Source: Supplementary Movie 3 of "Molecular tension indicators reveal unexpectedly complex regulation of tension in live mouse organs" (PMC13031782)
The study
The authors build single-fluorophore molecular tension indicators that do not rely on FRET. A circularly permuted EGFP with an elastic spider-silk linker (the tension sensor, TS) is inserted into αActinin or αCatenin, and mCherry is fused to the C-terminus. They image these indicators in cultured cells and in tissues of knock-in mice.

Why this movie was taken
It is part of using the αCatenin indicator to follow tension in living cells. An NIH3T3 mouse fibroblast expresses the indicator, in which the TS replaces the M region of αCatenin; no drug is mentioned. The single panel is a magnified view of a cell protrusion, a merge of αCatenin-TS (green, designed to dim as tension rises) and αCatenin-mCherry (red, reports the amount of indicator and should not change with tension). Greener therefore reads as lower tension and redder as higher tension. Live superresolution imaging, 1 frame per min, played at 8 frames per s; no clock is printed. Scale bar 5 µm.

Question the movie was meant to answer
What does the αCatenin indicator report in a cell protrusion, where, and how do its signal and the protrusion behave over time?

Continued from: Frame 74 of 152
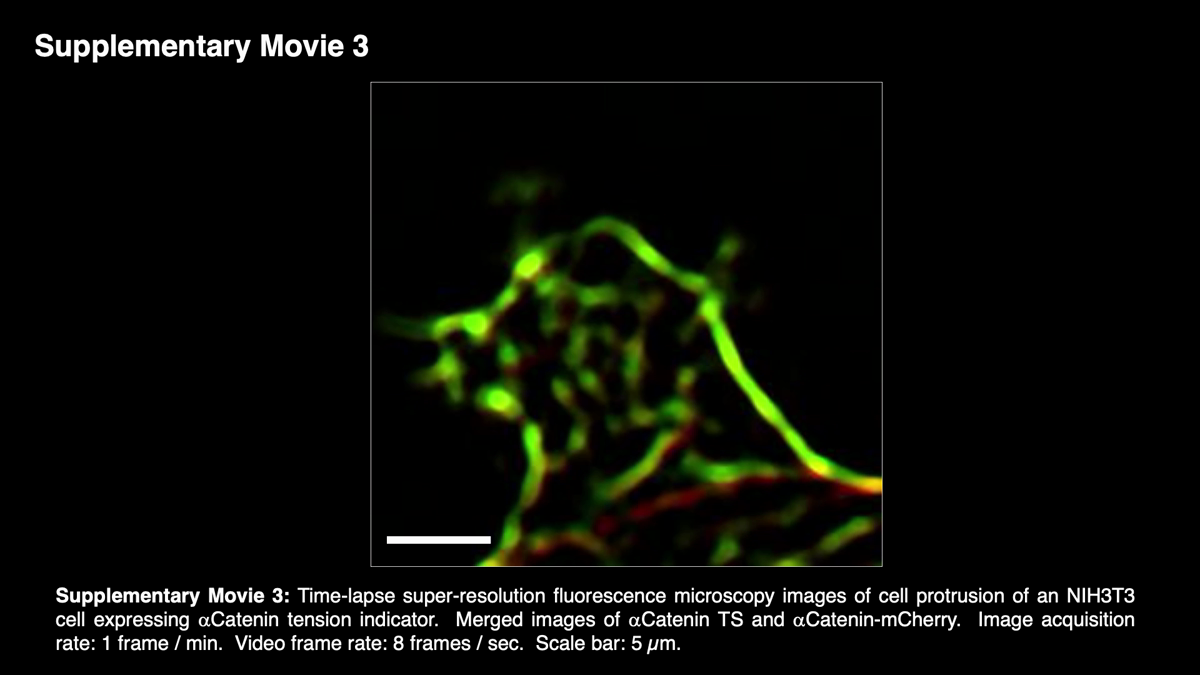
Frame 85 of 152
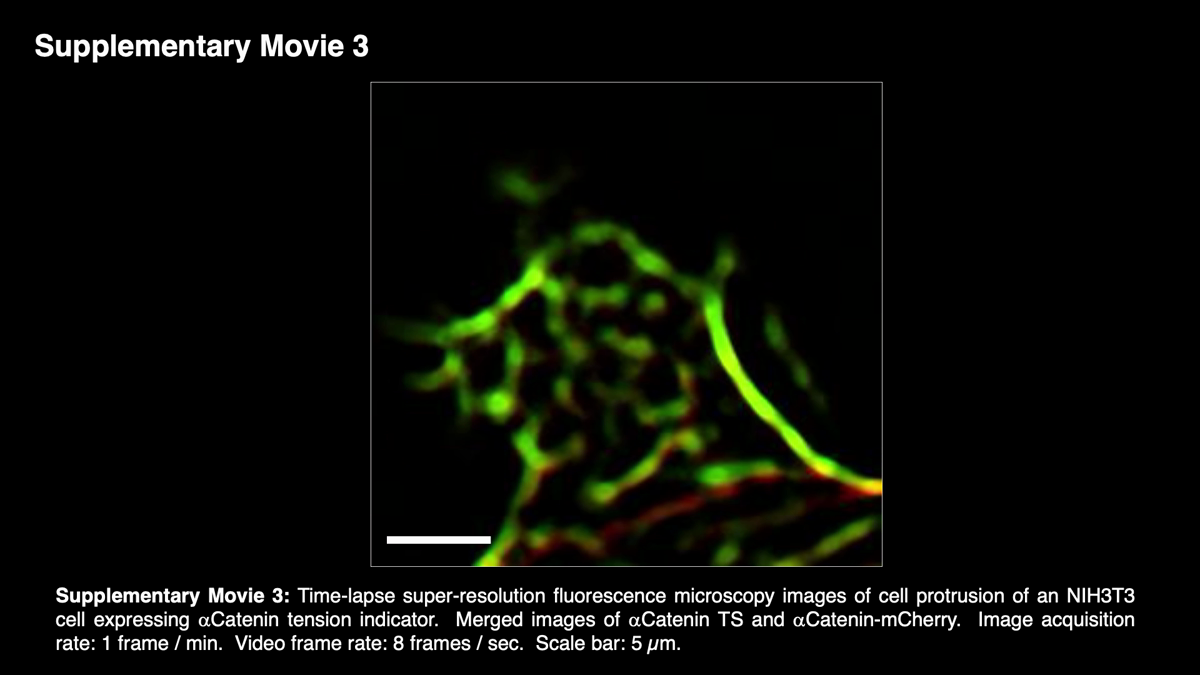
The long strut bows inward while its ends hold, as if the protrusion's side were being drawn toward the interior or losing support from behind. Over three steps its sag deepens from about 0.45 to 0.6 µm, and its mCherry rises by a further tenth or so. In other adherent cells, contractile edges curve inward between anchored points. The strut's mCherry share stays level along its dimmer edges, so bowing brings no clear αCatenin load, but its brightest parts already fill the TS display range and cannot be read. Beyond it a strand appears faintly, then brightens, near where spots and rods lay before: probably a ruffle, actin bundle or neighbouring structure. If it belongs to this cell, the strut is not the true margin on this side.

The outline otherwise persists. The outer node spreads into the flank strand, the strut standing on the cable's end forks, and the oblique inner strut gains a node at its lower end while the mesh rearranges, consistent with actin turnover or shifting folds. The detached patch beyond the outer node doubles in area.

mCherry weakens where the inner strut meets the mesh, so that signal was not lasting. The cable's middle stays mCherry-dominated and about as bright in mCherry, while a little TS returns, so the rise just before may have been fluctuation; sustained tension remains plausible.

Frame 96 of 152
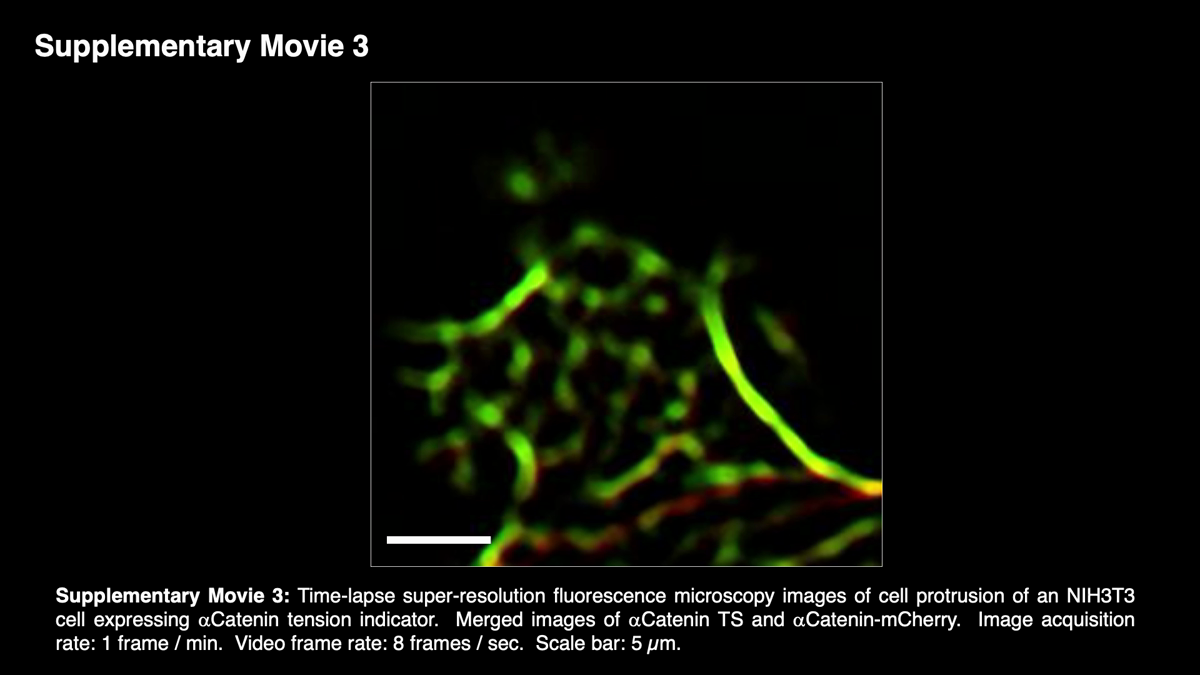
The cable's middle gains TS signal over all three steps while its mCherry holds or rises slightly, so αCatenin there is probably becoming less loaded. TS more than doubles and the mCherry excess about halves, patchily, with one stretch leading; the cable's own stretch nearest the long strut keeps its strong mCherry excess. Fluctuation, or TS-rich material moving alongside, could contribute, but loss of indicator could not.

The protrusion's struts sort into a stable frame around a turning-over interior. The long strut keeps its inward bow without deepening it and stops brightening, so whatever drew it in has balanced or stopped. The flank strand from the outer node consolidates into a straighter rod, while inside the mesh a loop above the oblique inner strut persists for two steps and then opens into separate spots. Actin turnover or folds leaving focus could both do this.

Outside the strut standing on the cable's end, a faint patch appears, rounds into a node, then spreads into short branches, perhaps a small ruffle or new actin assembly. That strut loses its fork and thins at its foot, weakening its link to the cable, yet it stays TS-rich, again without an obvious αCatenin load change.

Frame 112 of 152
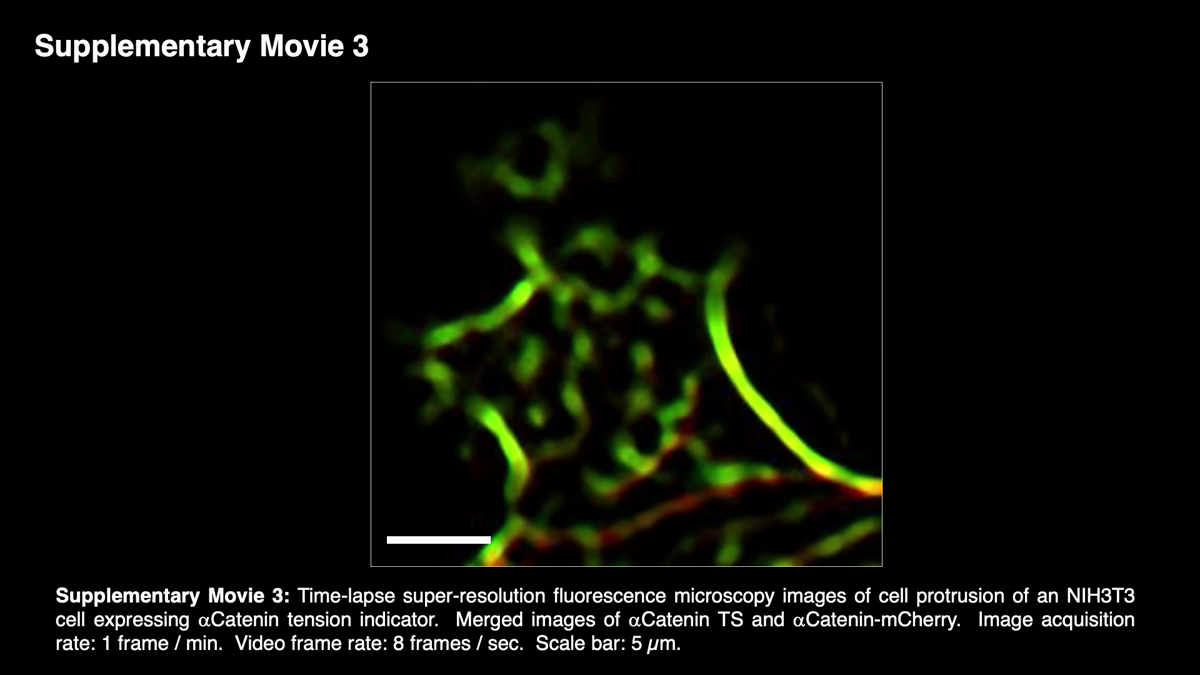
The protrusion settles into a concave frame: its side struts curve inward between corners that persist, while outlying parts on its sides are withdrawn or lost. The long strut smooths into an even inward curve, its sag reaching about 0.75 µm; the strand outside it breaks into spots and fades, and the flank's outward spikes and small outer branches shorten or vanish. This fits a margin under inward pull between attachment points, with slight local retraction, although adhesions are unlabelled. These edges stay TS-rich. The long strut's mCherry share rises by roughly a tenth, which could mean modest αCatenin loading as it curves, but TS near its display limit makes that tentative.

Growth continues at the corners: a spur lengthens outward from the outer node, and a thin link joins the arch to the long strut. Beyond the outer node, the detached patch opens into a cup and then a ring, doubling in area to about 7 µm², perhaps a ruffle or a thin sheet spreading outward. Inside, a loop forms on the oblique inner strut within the last step.

The strut standing on the cable loses and regains its foot contact. The cable's middle becomes more continuous, but its mCherry excess does not recover to its earlier level; TS stays raised, so the easing of load looks lasting so far.

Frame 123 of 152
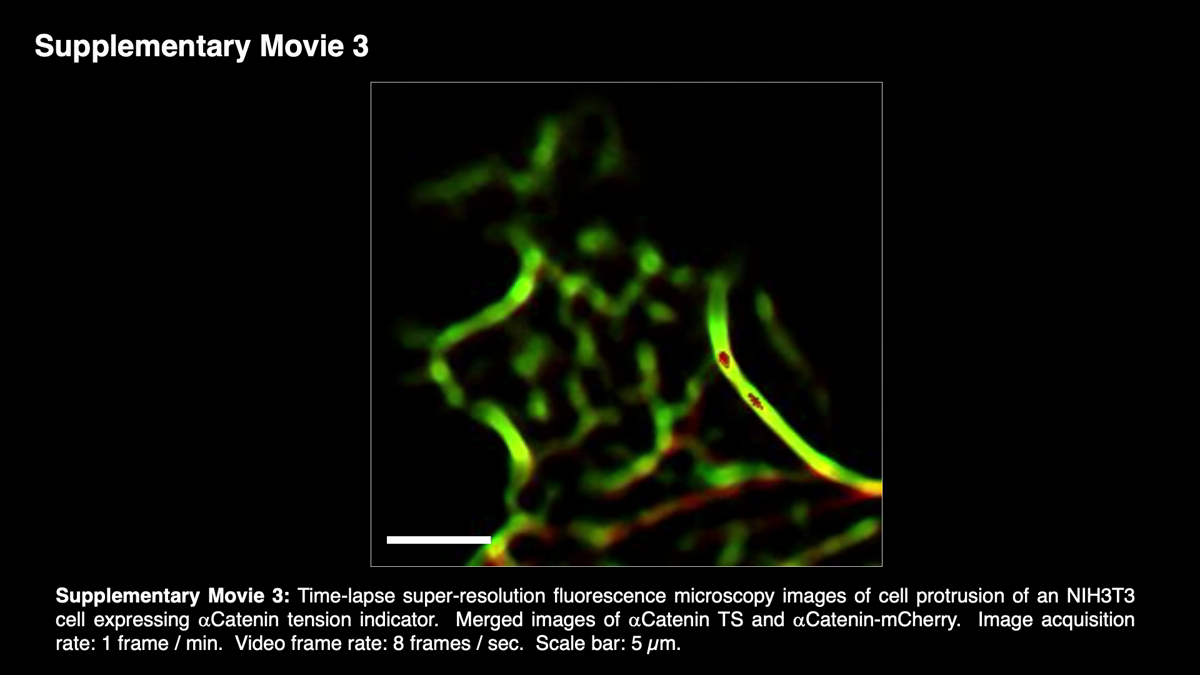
The long strut has stopped gathering indicator and the protrusion keeps its concave frame, the bow deepening slightly to nearly 1 µm. The strut's mCherry changes by only a few per cent over three steps. The small, sharp-edged mCherry-only spots that appear in its brightest part probably mark TS signal exceeding the display range, not sudden tension, since the surrounding strut is very bright in both markers.

The cable's middle eases further: TS rises by about half while mCherry rises less, so its mCherry excess shrinks and is now strong mainly in the stretch nearest the long strut. Declining αCatenin load over most of the middle fits this, though added TS-rich material along the cable would look similar.

On the flank, separate nodes link toward the lower strut, making that side more continuous. The outer node's spur shortens, and the arch's link to the long strut breaks into spots. Beyond the corner, the ring breaks up and spreads into branches covering about 10 µm², consistent with a ruffle. The strand outside the long strut returns, so its earlier fading was not permanent withdrawal.

The oblique inner strut's loop opens into a hook and is then lost, while mCherry strengthens beside its junction, perhaps from channel offset or local tension.

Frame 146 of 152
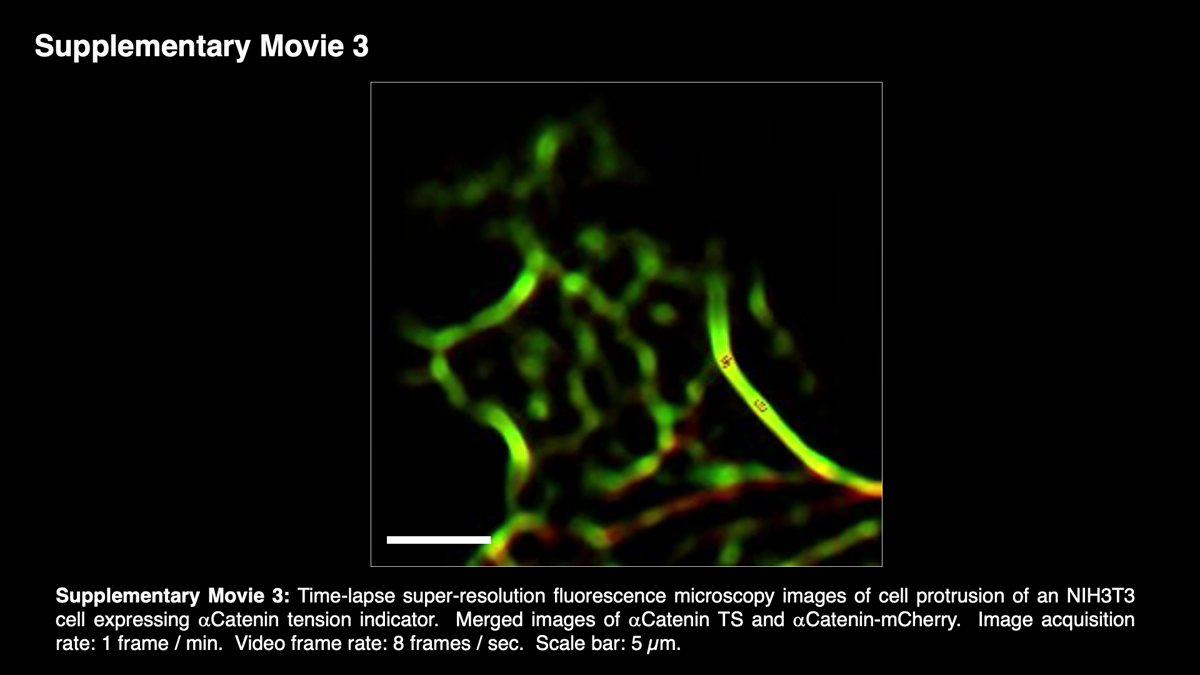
The protrusion makes one more internal rearrangement, probably within a minute, and then nothing changes at all. As at the start, stillness in even the faintest fragments suggests a held final image, so it says nothing about the network stabilising.

In that step, the inner strut's separate rod joins both the mesh above and the node below, remaking a continuous path. Near the arch, two nodes link through a faint curved strand, while the strand outside the long strut and the outlying ruffle-like branches break into spots. Actin bundle turnover or shifting folds could explain this; the concave frame holds. The rejoined strut remains TS-rich, with no obvious αCatenin loading.

The long strut's mCherry-only spots shrink to hollow outlines without moving, which supports display clipping rather than tension. mCherry persists beside the inner junction. The cable's middle still shows more mCherry than TS, but its excess is now about half of what it was at the start. Across the movie, struts remodel quickly at apparently low tension, while the cable begins as the best candidate for load and later seems to relax along most of its middle. The merge alone cannot turn this into force.

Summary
ΑCatenin binds F-actin, so pulling by actomyosin on an anchored indicator should stretch the TS and dim it relative to mCherry. The movie holds 28 different images, changing from frame 28 to frame 127: 27 minutes at the stated rate. The stillness before and after is held images.

Over the first 9 minutes (to frame 59), TS-rich struts joined, broke and rejoined within a minute or two. By 11–13 minutes (frames 66–74), they formed an arch and a nearly continuous outline. The long strut then bowed inward, its sag growing from about 0.35 µm (frame 66) to 0.6 µm (frame 85, 16 minutes) and 0.9 µm at the end, and by frame 112 (23 minutes) the protrusion had a concave frame around a remodelling interior. The same strut roughly doubled its mCherry, mostly between frames 47 and 85, with TS rising until it filled the display range. The main outline advanced little, but from frame 70 a detached, ruffle-like patch grew beyond one corner to about 10 µm². The basal cable kept its course, its middle shifting about 1 µm toward the cell interior, some of it perhaps drift.

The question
Partly answered. The indicator reports apparently low αCatenin tension in the protrusion's struts and relatively higher tension in the middle of the basal cable. That contrast is clearest in frames 1, 40 and 59 and survives correction of a channel offset of about 0.15 µm, which explains most fringes. It is not constant. The cable's mCherry-to-TS display ratio was about 2.5–4 over the first 9 minutes, up to 5 or more around frames 62–78, then fell to about 1.7 by frame 96 and 1.4 at the end. TS rose several-fold from its low while mCherry changed little, and the other struts shifted only slightly, so αCatenin load on the cable probably eased; only its stretch nearest the long strut stayed strongly mCherry-rich. The long strut drifted the other way, its mCherry share rising by about a fifth as it bowed, perhaps modest loading, but TS clipping makes that uncertain. Joining and breaking of struts brought no convincing change. The αCatenin indicator is reported to respond to blebbistatin (PMC13652716), but this movie has no drug or tension-insensitive control, so the force reading remains an inference.

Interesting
1. The cable apparently relaxes while the protrusion's edge turns into concave, indicator-rich arcs (frames 85–146). Load may pass from the cable to the new edge, or the two may be unrelated. The cable's ratio change is clear; the explanation is not. Label myosin and adhesions, cut the cable or an arc with a laser, and compare unsaturated, registered ratios with a tension-insensitive indicator.

2. A second, thinner mCherry-rich line inside the cell converges with the cable toward the long strut's base (frames 59 and 96), and its mCherry excess also falls later. It could be another loaded bundle meeting a shared anchor. Moderately sure of the line, unsure of the load. Image paxillin and F-actin, correct registration with beads, then inhibit myosin.

3. Loops and an arch recur along similar paths, and a detached patch spreads into branches beyond the outer node (frames 70–146). These could be ruffles or a thin sheet, or actin reassembling at a preferred margin. Growth and recurrence are clear, mechanism is not. Use a membrane marker, an actin marker and fast volumetric imaging, with Arp2/3 inhibition.

